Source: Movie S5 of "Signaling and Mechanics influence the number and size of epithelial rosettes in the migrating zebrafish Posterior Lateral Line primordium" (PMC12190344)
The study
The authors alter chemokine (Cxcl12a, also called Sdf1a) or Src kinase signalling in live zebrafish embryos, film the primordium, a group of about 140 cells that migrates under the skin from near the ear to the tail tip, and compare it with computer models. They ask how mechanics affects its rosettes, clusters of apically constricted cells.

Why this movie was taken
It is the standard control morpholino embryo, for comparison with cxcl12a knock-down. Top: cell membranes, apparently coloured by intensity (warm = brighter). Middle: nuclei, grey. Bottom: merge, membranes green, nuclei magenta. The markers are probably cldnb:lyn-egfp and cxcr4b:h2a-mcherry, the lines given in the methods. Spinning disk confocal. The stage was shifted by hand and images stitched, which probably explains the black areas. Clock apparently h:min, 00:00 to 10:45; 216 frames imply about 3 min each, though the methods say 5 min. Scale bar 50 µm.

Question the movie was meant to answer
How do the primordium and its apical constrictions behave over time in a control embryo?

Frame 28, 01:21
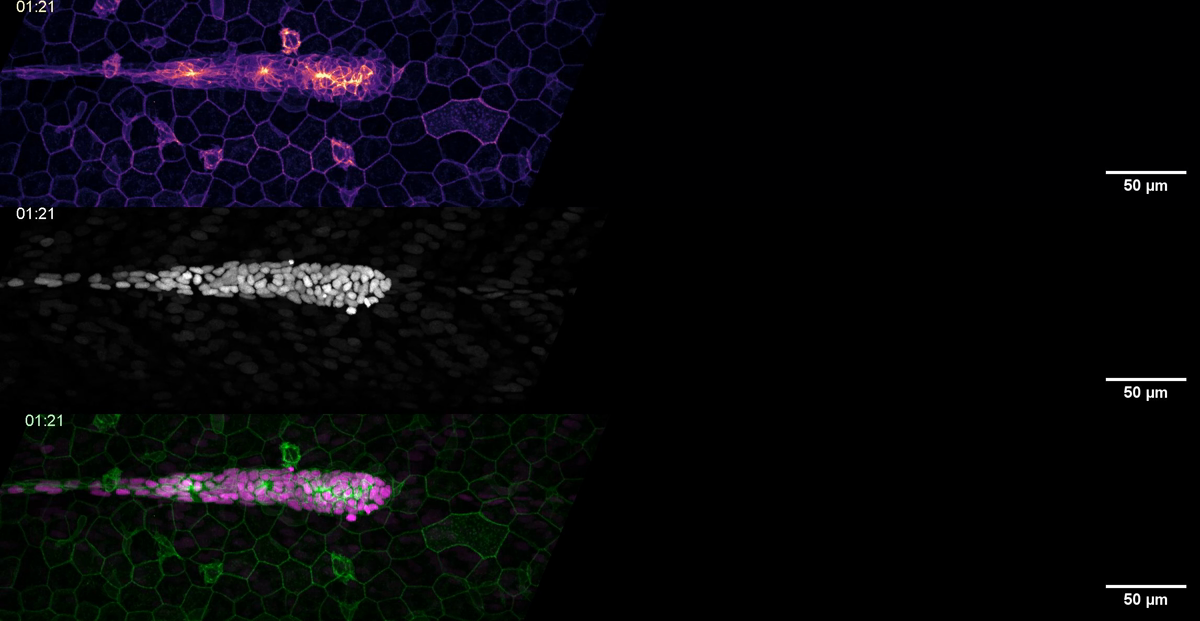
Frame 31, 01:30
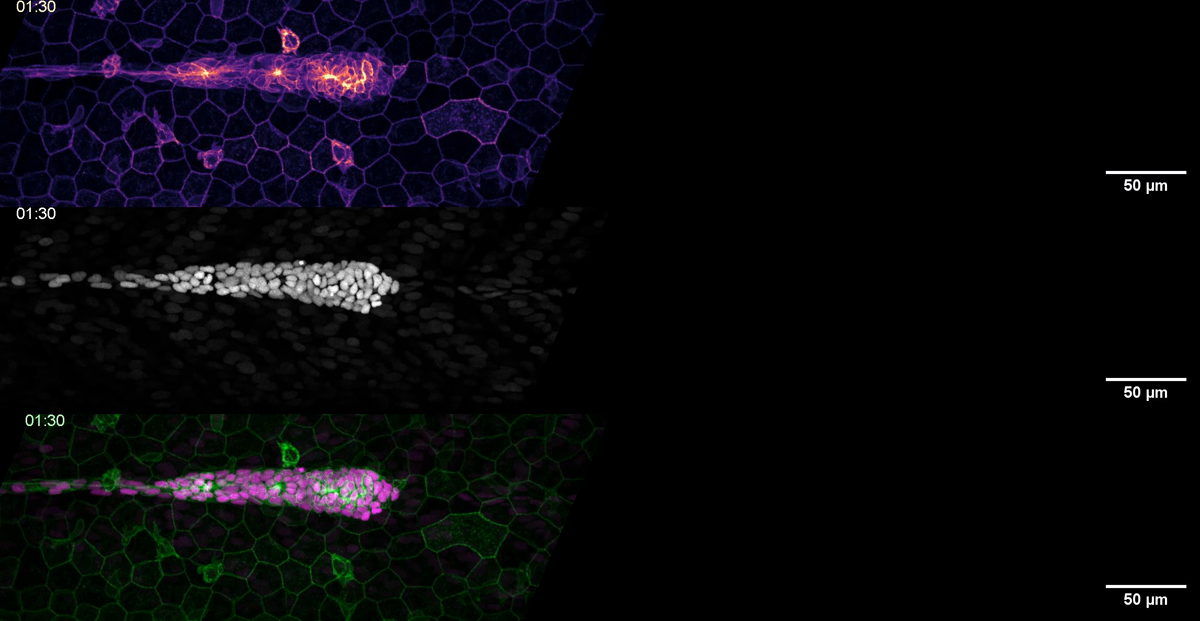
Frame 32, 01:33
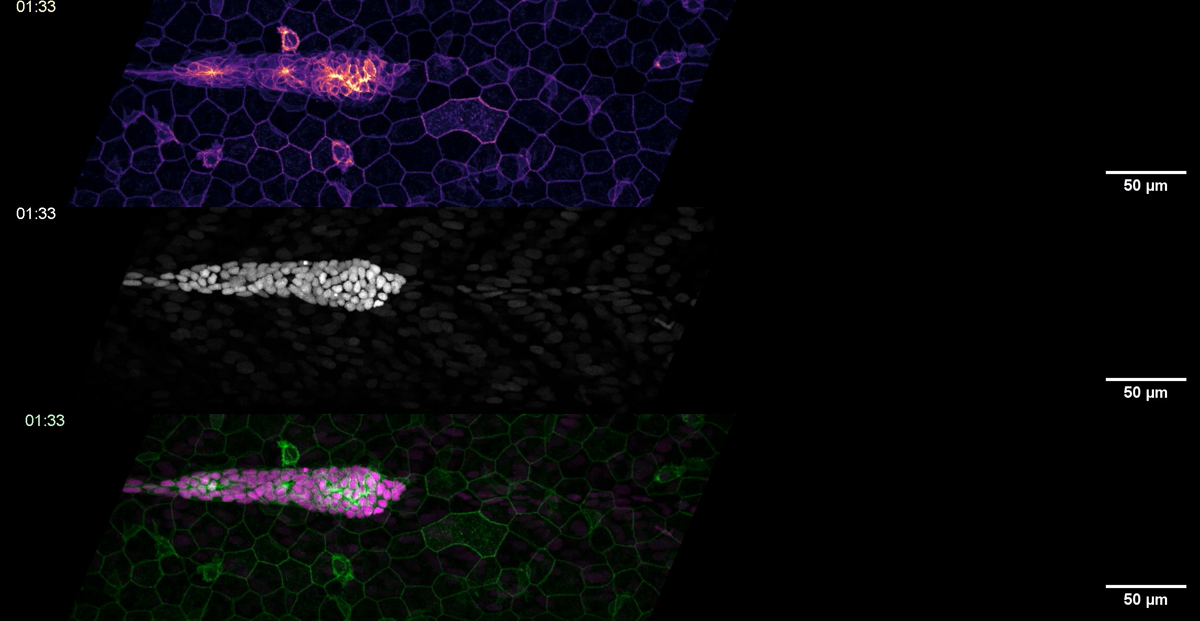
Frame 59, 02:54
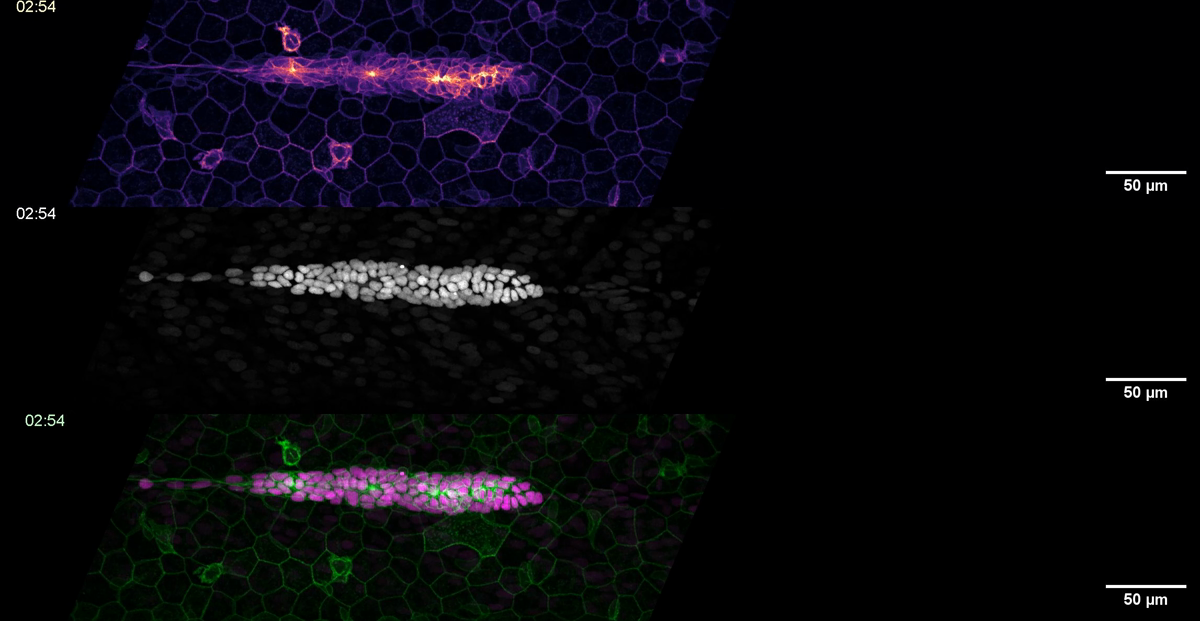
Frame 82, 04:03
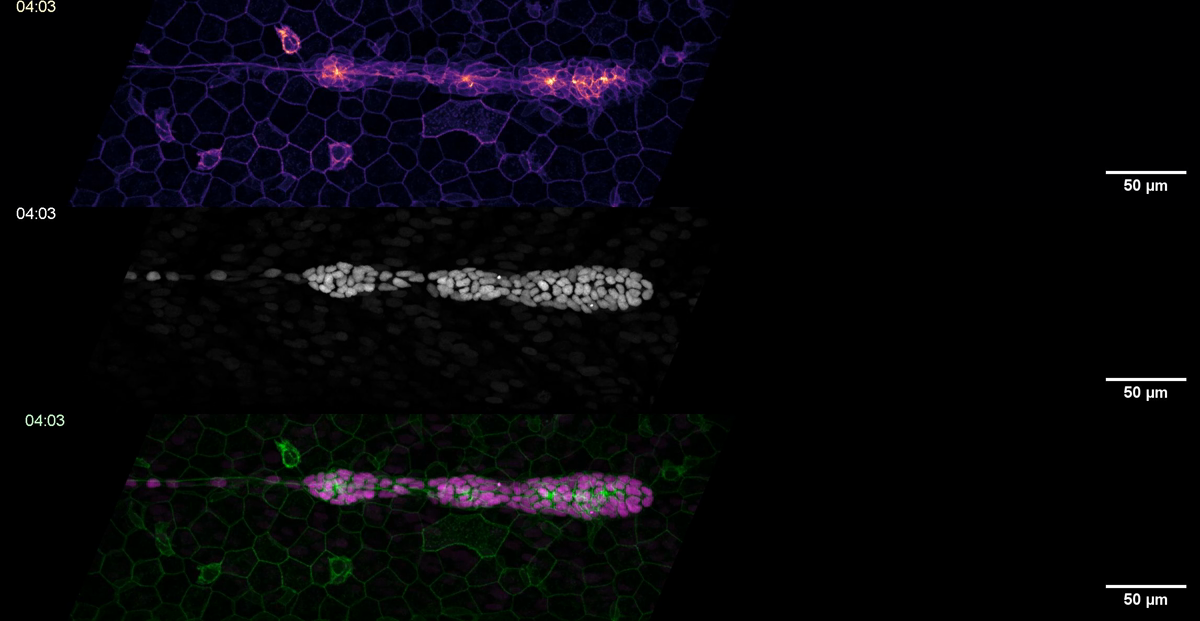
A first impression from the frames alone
Repeated stretch and catch-up cycles about 2.5-3 h apart. Seen: catch-up phases end near 01:30, 04:03, 06:30 and 09:24-09:30, and the group extends after each. Tip lead over the third centre runs about 63, 96, 61, 86, 72 and 106 µm from 04:03 to 10:45. Inference: the ends are spaced about 2.4-3 h, which could mean a relaxation oscillator (for example leader traction coupled to self-made chemokine gradient recovery, or to rosette shedding), or irregular fluctuation. Four cycles in one embryo cannot decide.

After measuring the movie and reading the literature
Migrating cell group stretches and compresses, front first
In one control zebrafish embryo the migrating lateral line primordium repeatedly stretches and catches up as it travels, with its front usually changing speed before the cells behind; whether a clock sets the rhythm, and what causes the delay, were not established.

Two limits come first: nothing here tests cause, and every freely migrating movie that I measured was filmed across stage moves. Within them, the first reader saw correctly that this control primordium moves like a concertina. With skin cells as reference (no registration shift above 3 px), the third rosette centre swings from 96 µm behind the tip at 5.25 h to 61 at 6.5, 85 at 7.7 and 72 at 9.55 h, while tip speed varies between about 25 and 87 µm/h. Three of the four named catch-up ends are clear; 04:03 is weak. Three of four stage moves lie near a speed change, and frame 84 has a 10 µm step suggesting lost minutes, but the swing from 7.25 to 9.95 h has no such match. Drops in total length near 3.9 and 5.4 h are loss of trailing rosettes, not compression.

Is there a clock? Stretching restarts at 1.85, 4.2, 6.85 and 9.65 h. Surrogates look that regular 4% of the time, and stretch rate peaks at 2.55 h with p = 0.05. But tip speed has no significant peak (p = 0.54), and the sdf1a-morpholino embryo, the only other record long enough, has intervals of 2.85 and 4.4 h. Weak rhythms would often be missed. Undecided.

The order of events is clearer, though not settled. By velocimetry, cells 40, 60 and 80 µm behind follow the front by 0.20, 0.45 and 0.75 h; a wild-type control gives 0.67 h at 80 µm and the sdf1a-morpholino embryo 0.65 h: 3 of 3 migrating embryos. Against it, the 80 µm lag disappears in the second half of this movie and is 0.15 h in the first half of the morpholino movie, and only one of three tracked rosettes follows with a delay (0.95 h). Lags were not tested for significance. Followers respond 15-30 µm before the place where the front slowed, more so farther back, so place alone fits poorly, but a local trigger at the front plus coupling remains possible. Mechanical relay is inference.

The preprint reserves the concertina for perturbed embryos and shows this control at three times. The published version already mentions periodic slowing and speeding in controls, in a figure I could not open. Backward velocity waves are known in monolayers, though far faster. What is left as new is the measured delay, as a new case of a known kind; it needs many control embryos with an unmoved stage.

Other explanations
1. Intrinsic oscillator, about 2.6 h (0.15). For: four onsets, CV 0.09 (4% of surrogates with as many intervals); stretch-rate autocorrelation peak 0.39 at 2.55 h, p = 0.05. Against: tip-speed peak 0.11 at 2.45 h, p = 0.54; the rhythm was picked by eye in the same movie; the 4.05 h turn is weak and beside a stage move; 0 of 1 other testable embryo shows it. Power is limited: a pure rhythm with half the variance is found 24-42% of the time, with 70% 61-85%.
2. Place-bound obstacles or low-chemokine stretches (0.35 as trigger of the front; 0.2 as main cause of the rear delay with short-range coupling). For: compaction stands nearly still in the skin frame near x = 230 µm; same-place correlation is not zero (0.82, 0.65, 0.51 at 40, 60, 80 µm). Against as sole cause: the best fit is 15, 25, 30 µm before the place (media-6 15, 30, 45), and lags are about half the transit time (0.75 against 1.5 h).
3. Stage move, lost time, focus or warming (0.1). For: 3 of 4 moves lie near a speed change; frame 84 has a clear jump. Against: skin registration clean, and the 7.25-9.95 h swing has no match. Deciding test, an embryo whose stage is never moved, is not available: media-2 stalls.
4. Rosette deposition frees the front (0.07). Loss from the front group at about 3.9 and 5.4 h against stretch onsets 1.85, 4.2, 6.85, 9.65 h; 1 of 2 is close, and the second is followed by slowing.

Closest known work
Nearest: PMC13405218 (opened, passages), the published version. Same: control primordia slow and speed 'periodically'; compaction when leaders slow, stretching when trailers slow. Left as new: the measured front-to-rear delay and the failed periodicity test.
PMC5990758 (opened passages), cultured epithelial monolayers. Same: velocity waves start at the front and travel backward; a front cell pulls its follower, which polarises late, giving oscillation. Differs: culture dish, waves about 10 µm/min, far faster than the roughly 70 µm/h here (0.20 h at 40 µm to 0.75 h at 80 µm).
PMC12190344 (opened): source preprint, concertina in perturbed embryos.
PMC7688310 (opened passages): primordium restarts after skin healing, leading cells stretch; no wave or period found.
PMC11459259 (abstract only): says the primordium moves at constant velocity.
PMC1847803 (abstract only): trailing cells slow at regular intervals before deposition; about the rear.

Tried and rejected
Whole-group length: rejected, loss of trailing rosettes makes sawtooth drops. Tip-speed autocorrelation for a clock: no peak beyond surrogates. Purely place-bound slowing: disfavoured by offset and lag. Rosette tracers: second rosette of main (r -0.18) and first of media-6 (r 0.30, 0.05 h) do not show the lag. Half-record splits: 80 µm lag lost in main second half and short (0.15 h) in media-6 first half. Automatic tracks R3/R4 in main partly merge and R3 jumps near 10 h; R2 in media-6 jumps, so only well-followed spans were used. Surrogates were matched on few autocorrelation lags, so p values near 0.05 are soft. PP1 not quantified. Checks failed; a check stopped after its autocorrelation output. My first draft wrongly said the 5.9 h slowing did not begin near a stage move; corrected here.

